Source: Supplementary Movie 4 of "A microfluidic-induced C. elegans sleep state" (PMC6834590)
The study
The authors film adult C. elegans in microfluidic chambers, where worms alternate between moving and quiescent bouts, and test whether the quiescence meets behavioural criteria for sleep and what influences it.

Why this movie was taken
It belongs to the stimulus-response tests. Day 1 wild-type (N2) adults, without a fluorescent marker, are in 110 x 1100 µm chambers in M9 buffer, apparently without food. Push-down valves deliver a strong mechanical pulse (30 psi; 0.5 s in the methods). Two animals are shown one after the other: the first classed as awake before the pulse, the second as quiescent (labelled Sleep). Bottom: the worm in its chamber. Top: activity trace (0 to 1, arbitrary units), from pixels changing between consecutive frames; the bar "Strong Mech" marks stimulation. State labels are the authors'. Valve movement itself disturbs the image and trace for about 2 s. Standard imaging is 3 frames per s; time bar 2 s; no clock or spatial scale bar.

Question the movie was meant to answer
How does each animal's movement compare before and after a strong mechanical stimulus, given its state beforehand?

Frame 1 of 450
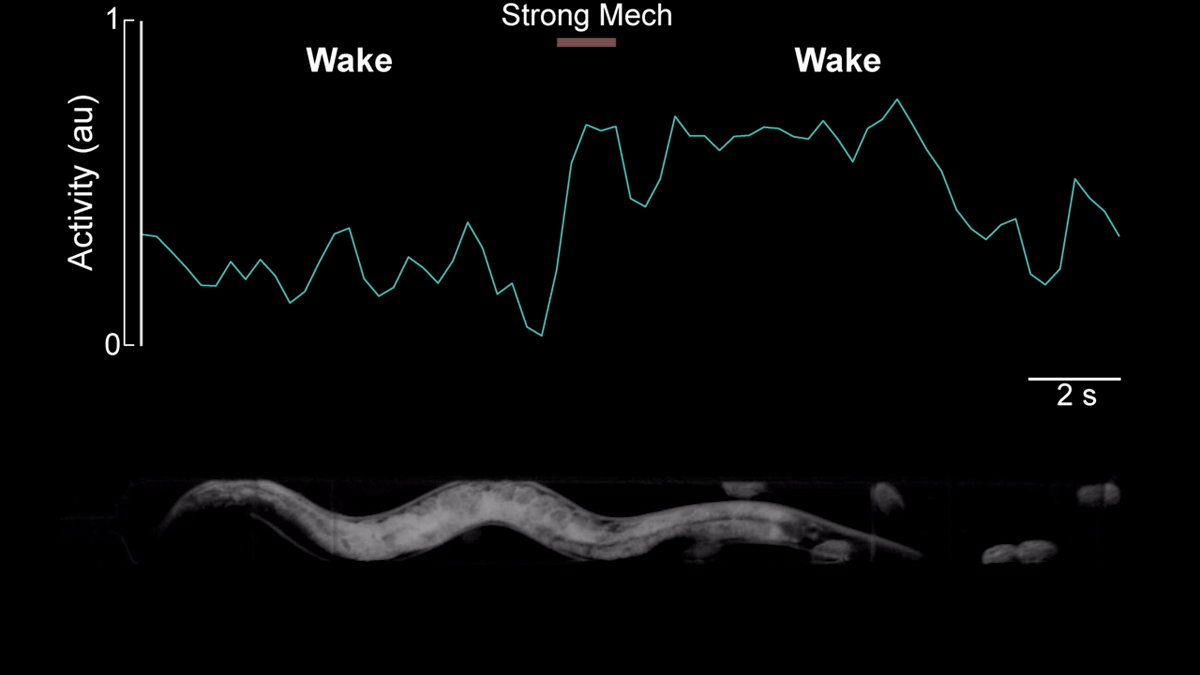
The system is an adult *C. elegans* hermaphrodite, whose body wall muscles bend it in alternating dorsal and ventral waves. Excitatory cholinergic motor neurons contract one side while GABAergic neurons relax the other, and premotor interneurons select forward or backward travel. In other work, touch receptor neurons carrying MEC-4 channels sense gentle touch, while neurons such as PVD and FLP sense harsh force; which of these the valve pulse recruits is not shown here. During worm sleep, neurons such as RIS quiet this circuit, yet a strong enough stimulus should still rouse the animal. That reversibility separates sleep from paralysis, and the awake animal provides the comparison.

This worm holds about two body waves pressed against the chamber walls, a posture suited to crawling. Its head probably points toward the open part of the chamber: the bright, granular intestine ends abruptly there, with small round structures just beyond it, probably the rear bulb of the pharynx, and a paler region about 0.15 mm long, as a pharynx should be. The tail then lies near the chamber's narrow mouth. Rounded outlines at mid-body are probably eggs in the uterus, and the oval bodies outside are probably laid eggs. One frame cannot show movement, but the trace, already drawn for the whole trial, fits the authors' Wake label: modest, fluctuating activity with a brief pause just before the pulse. Activity then stays high for several seconds, outlasting the roughly 2 s valve disturbance, so a behavioural response is expected.

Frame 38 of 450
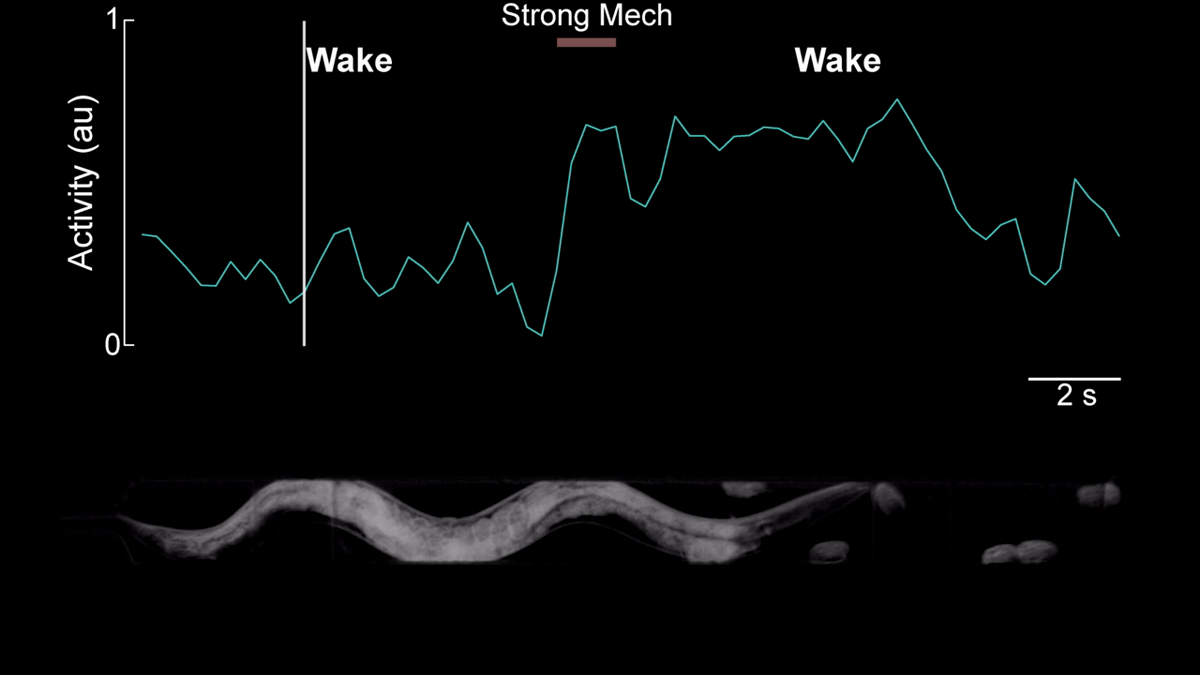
The awake worm crawls slowly backward, generating thrust by passing muscle contractions from tail to head. Over about 3.5 s by the time bar, its bends shift headward while the body slides the opposite way by roughly 50 µm, mostly in the first 1.3 s. Its other end straightens into the narrow mouth of the chamber and shows a thin, whip-like tip, which strengthens the reading of that end as the tail. In other work, AVA premotor interneurons and A-type motor neurons drive such backward crawling.

The bends travel about a third of a wavelength, a rhythm near 0.1 Hz and far slower than swimming in open liquid. Wall contact and the animal's low motor drive probably both contribute. The laid eggs stay in place, so the worm is propelling itself rather than being carried by flow. Activity falls from about 0.35 to 0.15 yet the wave persists, so low activity here is slow locomotion, not quiescence. This is the pre-stimulus baseline.

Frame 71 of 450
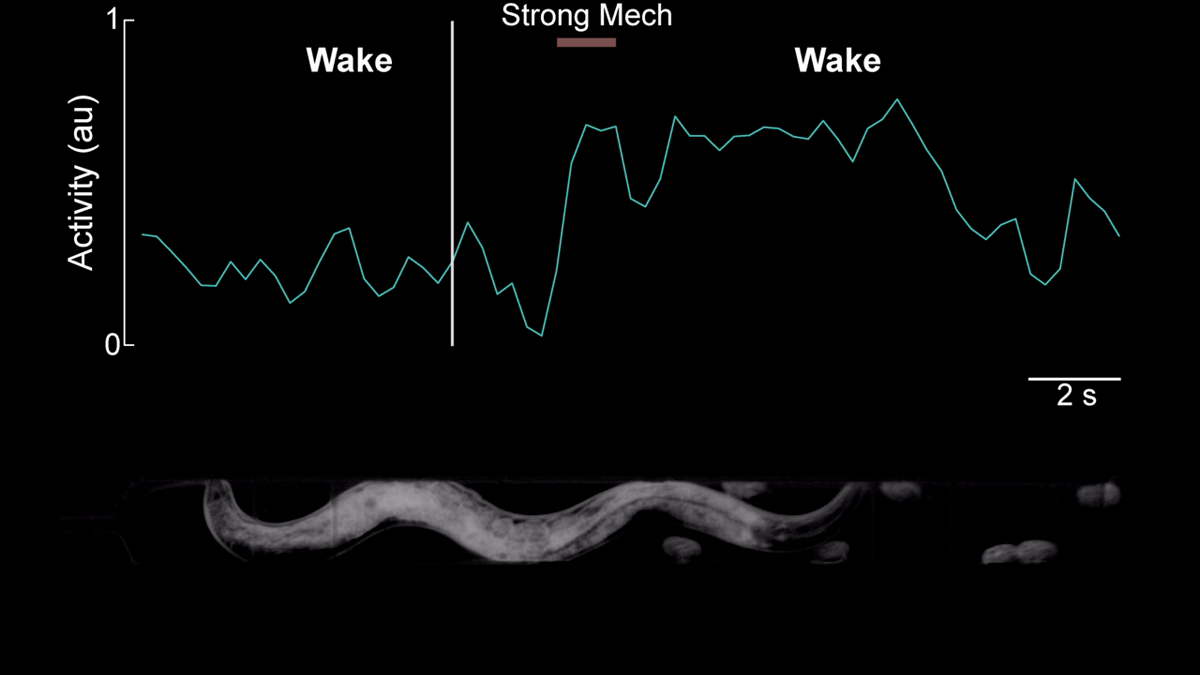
The awake worm's backward crawl stalls: its tail pulls back from the chamber's narrow mouth and curls into a deep bend against the wall, while body bends keep travelling toward the head. Over about 3.3 s the body, with its eggs, shifts roughly 25 µm headward. The curled end trails a fine thread along the wall, the whip-like tip of a hermaphrodite tail.

A clean switch to forward crawling would send bends from head to tail, and they do not. This is more likely backward bending that slips because the tail has met a dead end, with AVA and A-type motor neurons probably still dominant. The head meanwhile presses along the wall and nudges a laid egg aside at about 6 s, as a probing head would. Activity peaks near 0.35 as the tail curls, then falls and fluctuates, showing that spontaneous adjustment precedes the pulse. The egg that becomes clear beside the front half of the body was already partly visible beneath it at the start, so it was uncovered rather than laid.

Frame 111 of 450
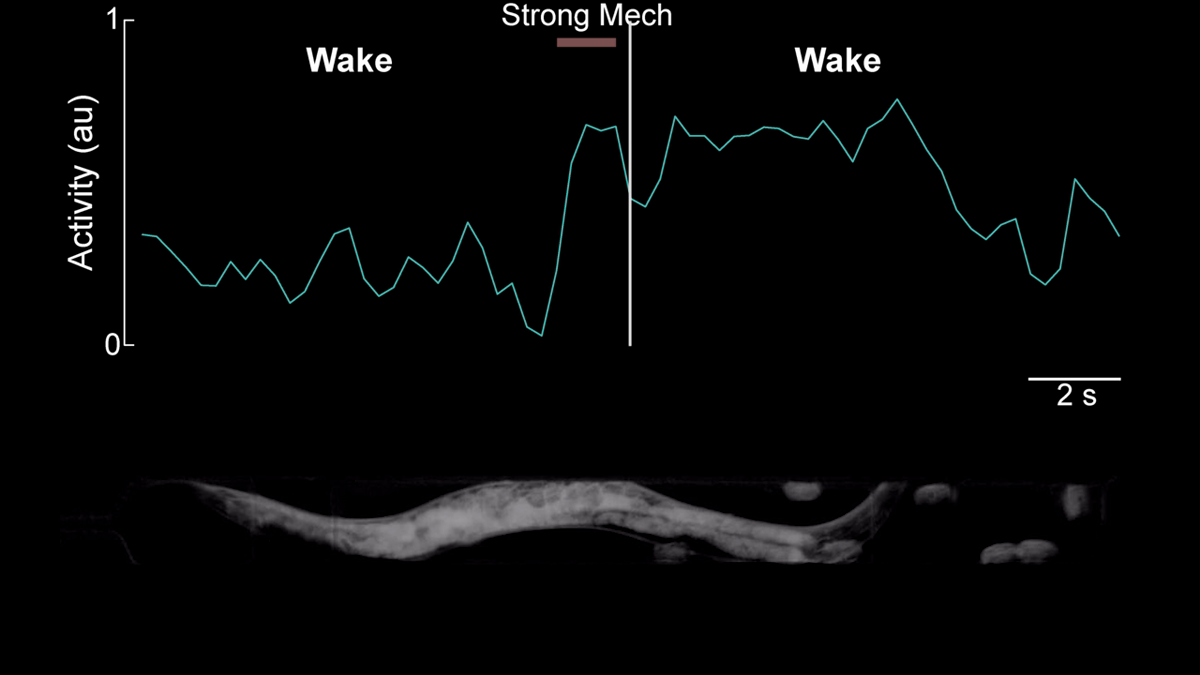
The awake worm nearly stops just before the stimulus, then remodels its bends during the valve pulse itself. Its tail uncurls at about 7.5 s and its trunk holds still as activity falls to about 0.03, although the head makes a small curl against a laid egg. The authors still score it awake: so brief a stop fits a pause in locomotor drive, not established sleep. The valve edges light up across the chamber near both the tail and the head, so both ends may be pressed.

In the first image with the valve edges visible the bends are almost unchanged, so the jump to about 0.65 is at first mostly valve disturbance. Over the next second the posture changes greatly: the bends step tailward, by about a quarter wavelength per image at first, the tail leaves the chamber mouth, and the front of the intestine gains roughly 30 µm headward. That combination suggests a forward run is starting, as other work reports when rear touch neurons speed forward crawling (PMC6435754), probably through AVB and B-type motor neurons. Several laid eggs move too, so fluid or wall motion also displaced the worm. Continued bending after the disturbance will be the cleaner evidence of a response.

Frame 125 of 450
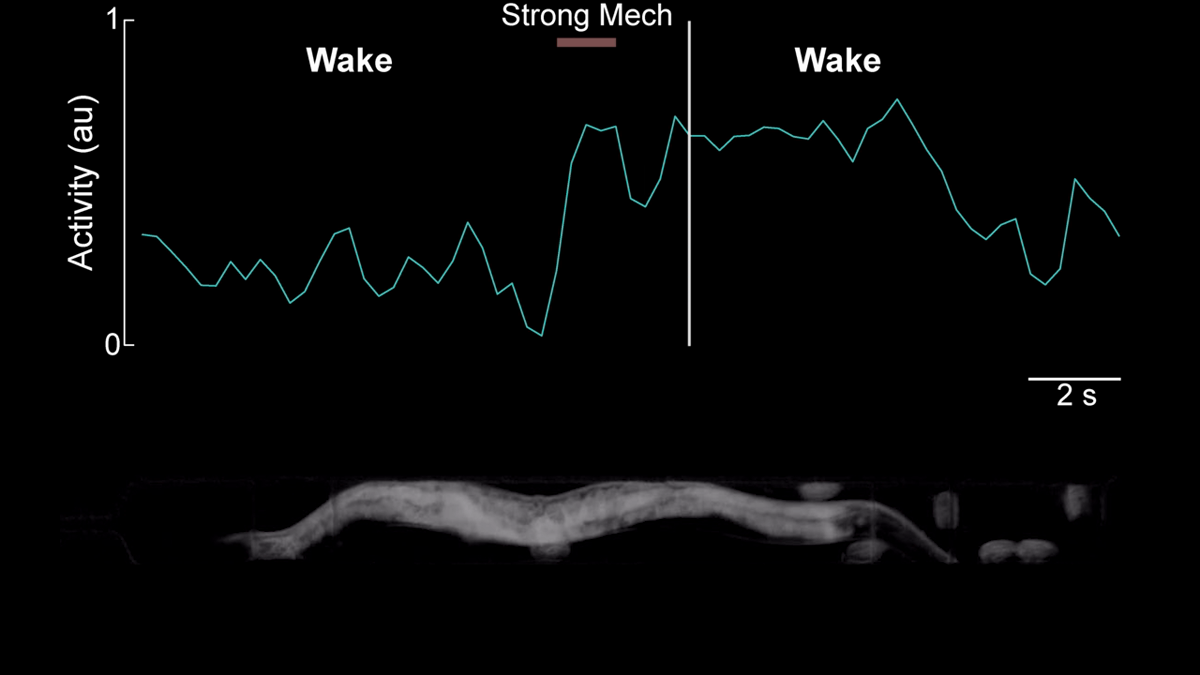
The awake worm now moves vigorously under its own power, so this is a behavioural response rather than a valve effect. Activity dips to about 0.42, then climbs to about 0.7. That second rise falls more than 2 s after the pulse began, and the pair of laid eggs lying well beyond the head stays still, so flow has settled. Muscle contraction remakes the posture within single 0.3 s steps: the tail swings from wall to wall, and the head flips across the chamber, reaches ahead and turns an egg.

The direction is probably forward. Over 1.3 s the front of the intestine advances roughly 45 µm headward, the main bend steps toward the tail, and a loose egg beneath the body is swept about 0.15 mm tailward, as expected if the bends push back against their surroundings. The slow backward crawl of the baseline has therefore probably given way to a forward escape, with AVB and B-type motor neurons as likely drivers. At 3 frames per s, however, bends jump nearly half a wavelength by the end, so wave direction is not secure throughout.

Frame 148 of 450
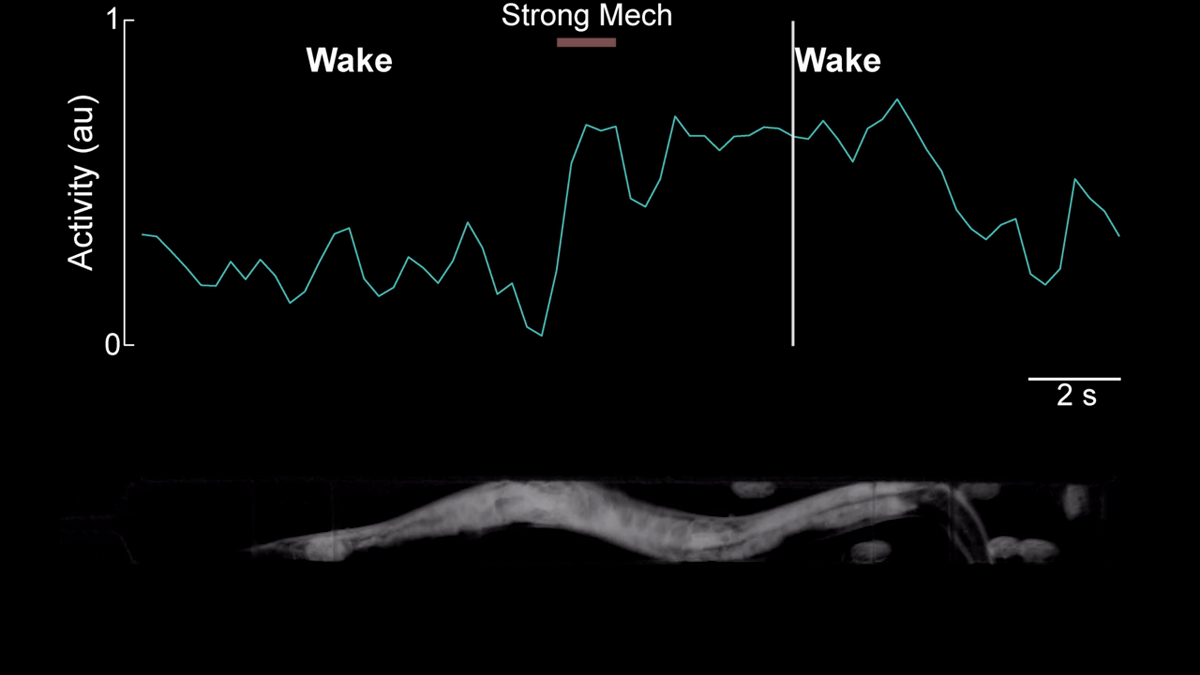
The awake worm sustains its forward escape, cycling body bends strongly about 4 s after the pulse ended. Activity stays near 0.6 to 0.67, well above its fluctuating baseline, so its nervous system is holding locomotor drive high rather than giving one brief start.

The forward reading gains support. Mid-body bends step tailward by about 0.3 to 0.4 of a wavelength per image, suggesting a rhythm a little above 1 Hz, roughly ten times the baseline. Undersampled backward bending could mimic this, but a loose egg is swept about 0.28 mm tailward along the body while the front of the intestine advances about 80 µm headward. This fits forward thrust, probably with AVB holding B-type motor neurons active.

Many bends yield little net travel: the worm slips, and its head folds sharply down against the wall beside the laid eggs, displacing one. Vigorous motor output here therefore does not mean efficient escape.

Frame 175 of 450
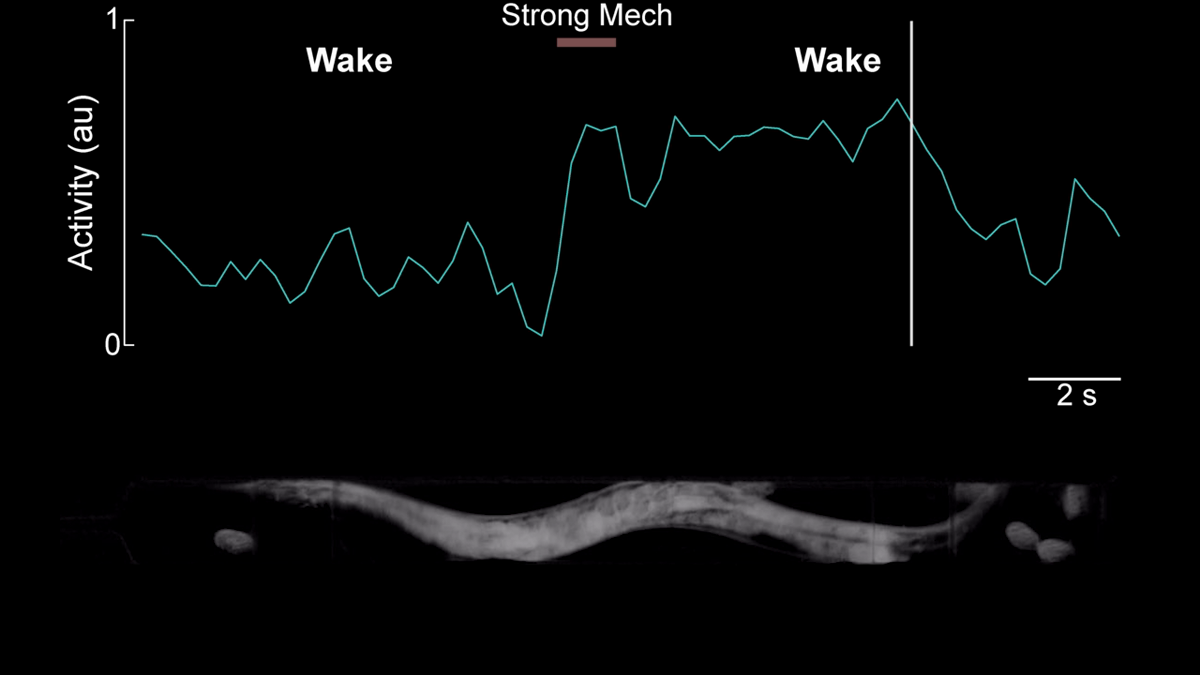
The awake worm keeps its escape drive high to about 6.5 s after the pulse, but its head is stuck. For roughly the first 1.7 s, the rear and middle of the body flip their bends from wall to wall while the folded head hardly moves beside the laid eggs, so the front seems wedged rather than relaxed, and the worm gains almost no ground. The head then unfolds, pushes among those eggs and swings to the opposite wall, scattering them. Activity peaks near 0.75 as it comes free; the moving head and eggs probably add to that value, so the peak need not mean stronger neural drive.

The bends still appear to step tailward, by about 0.4 of a wavelength per image, and a loose egg is carried a further 0.1 mm tailward, to beside the tail. Both fit continued forward drive through AVB, although such large steps leave wave direction open and tail sweeps or the fluid they stir could also move the egg. Once free, the body slips slightly back instead of running on, so alternation between AVB- and AVA-driven states is possible. Activity has only just begun to fall.

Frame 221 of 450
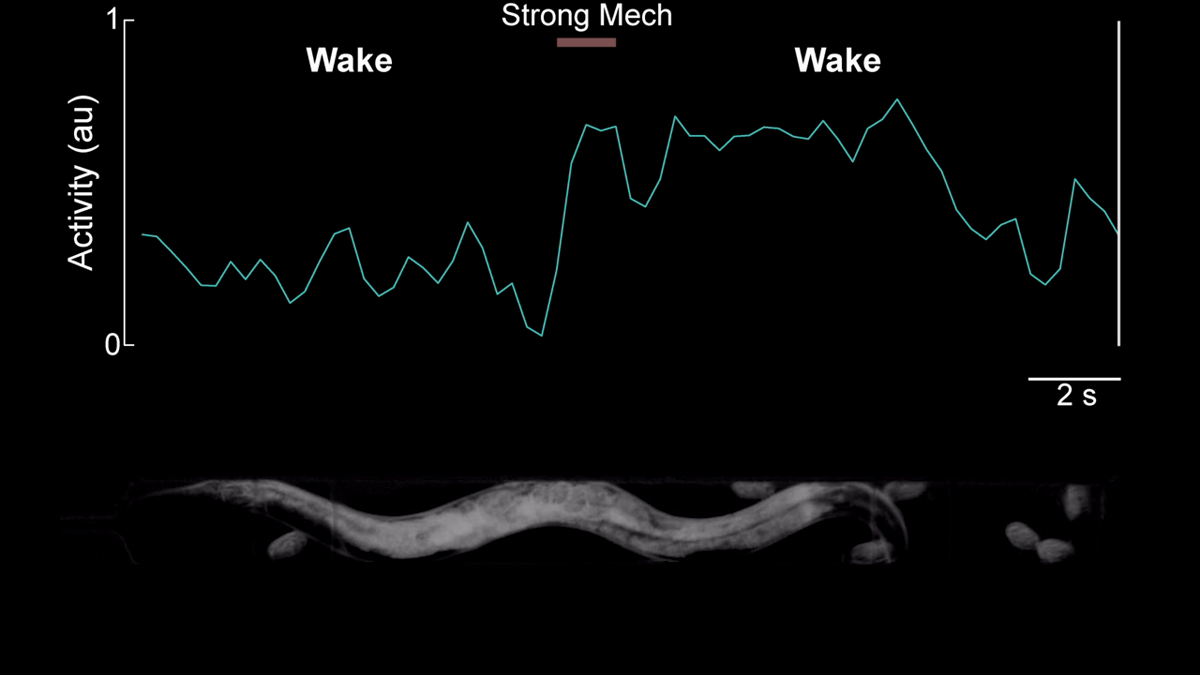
The awake worm's escape drive subsides and gives way to slower, mostly backward crawling. Activity falls to about 0.32 roughly 8 s after the pulse, dips to 0.18, rebounds to about 0.5 and ends near 0.34, so arousal fades unevenly toward its pre-stimulus range without becoming quiescence.

Early on, the tail still swings from wall to wall and bends step tailward, yet the body slips back, so the forward drive is no longer gaining ground. From about 18.5 s the bends drift slowly headward, then hold their place, while the body slides tailward through them and the whip-like tail returns toward the chamber mouth. In all, the front of the intestine retreats roughly 0.1 mm. The loose egg near the tail is now pushed headward, as backward thrust predicts, so AVA and A-type motor neurons probably dominate, as in the baseline. In the last second, as activity rebounds, bends step tailward and the body gains about 30 µm headward, a brief return to forward travel. Fading arousal that lets the two premotor states alternate could underlie these switches.

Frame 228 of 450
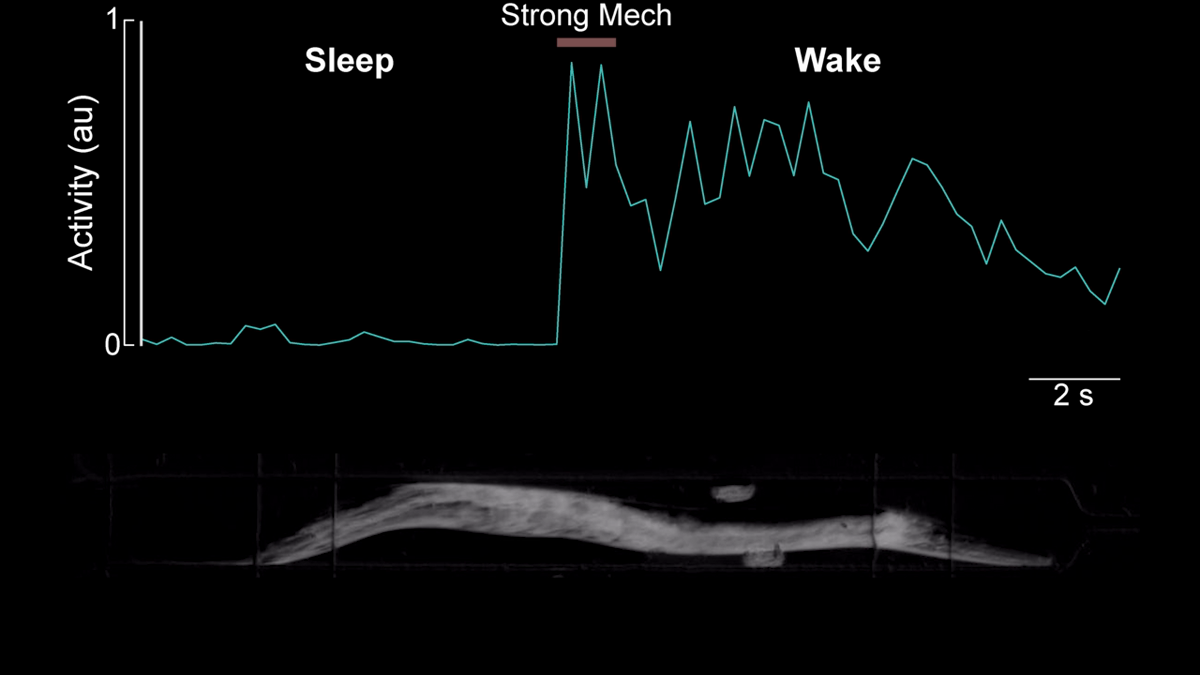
The subject is now a second adult, scored asleep before its pulse, so the change in posture since the last note is a difference between animals, not a transition. This worm lies extended in one shallow wave, where the awake worm held about two deeper bends. In other work, larvae in sleep-like lethargus flatten their bodies, yet their remaining bends are held by active muscle (PMC4099128), so a flat posture need not mean slack muscle. In the study's companion weak-pulse movie, another animal scored asleep lies still in deeper bends, so shallow bending is not a reliable sign of this state. A brighter region before the tapered end near the chamber mouth may be the front of the intestine, making that end the head, and a thin line along the wall at the other end may be the tail tip.

The complete trace shows activity close to zero for about 9 s before the pulse, apart from small bumps up to about 0.06, well below the awake worm's usual baseline. The twin spikes near 0.86 probably include valve disturbance, but the rise to about 0.7 nearly 3 s after onset falls beyond it and predicts real arousal. Reversible quiescence would argue against paralysis.

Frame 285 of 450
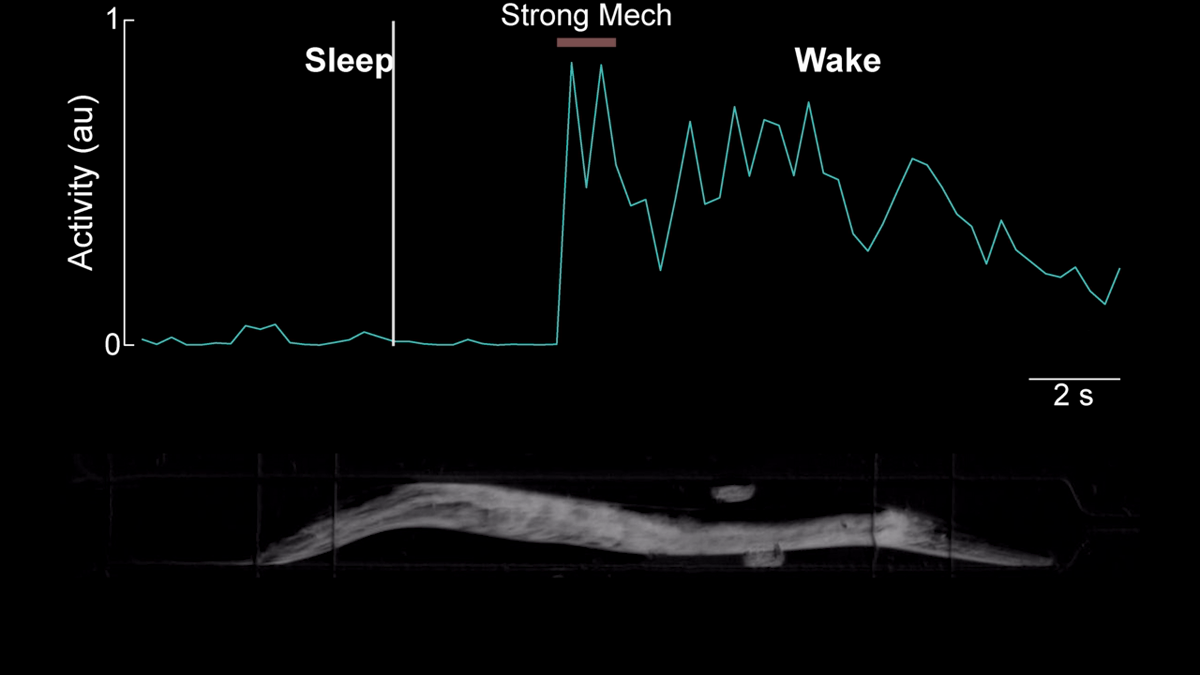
The second worm remains quiescent. For about 5.5 s by the time bar, it holds the same shallow bend, with both ends and the mid-body in place, and no bending wave travels along it. The awake worm's dip to about 0.03 was momentary, whereas this animal stays near zero throughout, so its locomotor drive is persistently low rather than briefly paused.

Two small bumps in activity, to about 0.06 and 0.04, each fade within roughly 1 to 2 s without changing its posture. They could be slight muscle twitches or shifts of internal tissue, but they do not grow into locomotion. In other work, RIS and related neurons hold premotor and motor circuits down during sleep, and that probably applies here. Stillness alone cannot separate sleep from immobility of another kind; the coming pulse tests whether this state can be reversed.

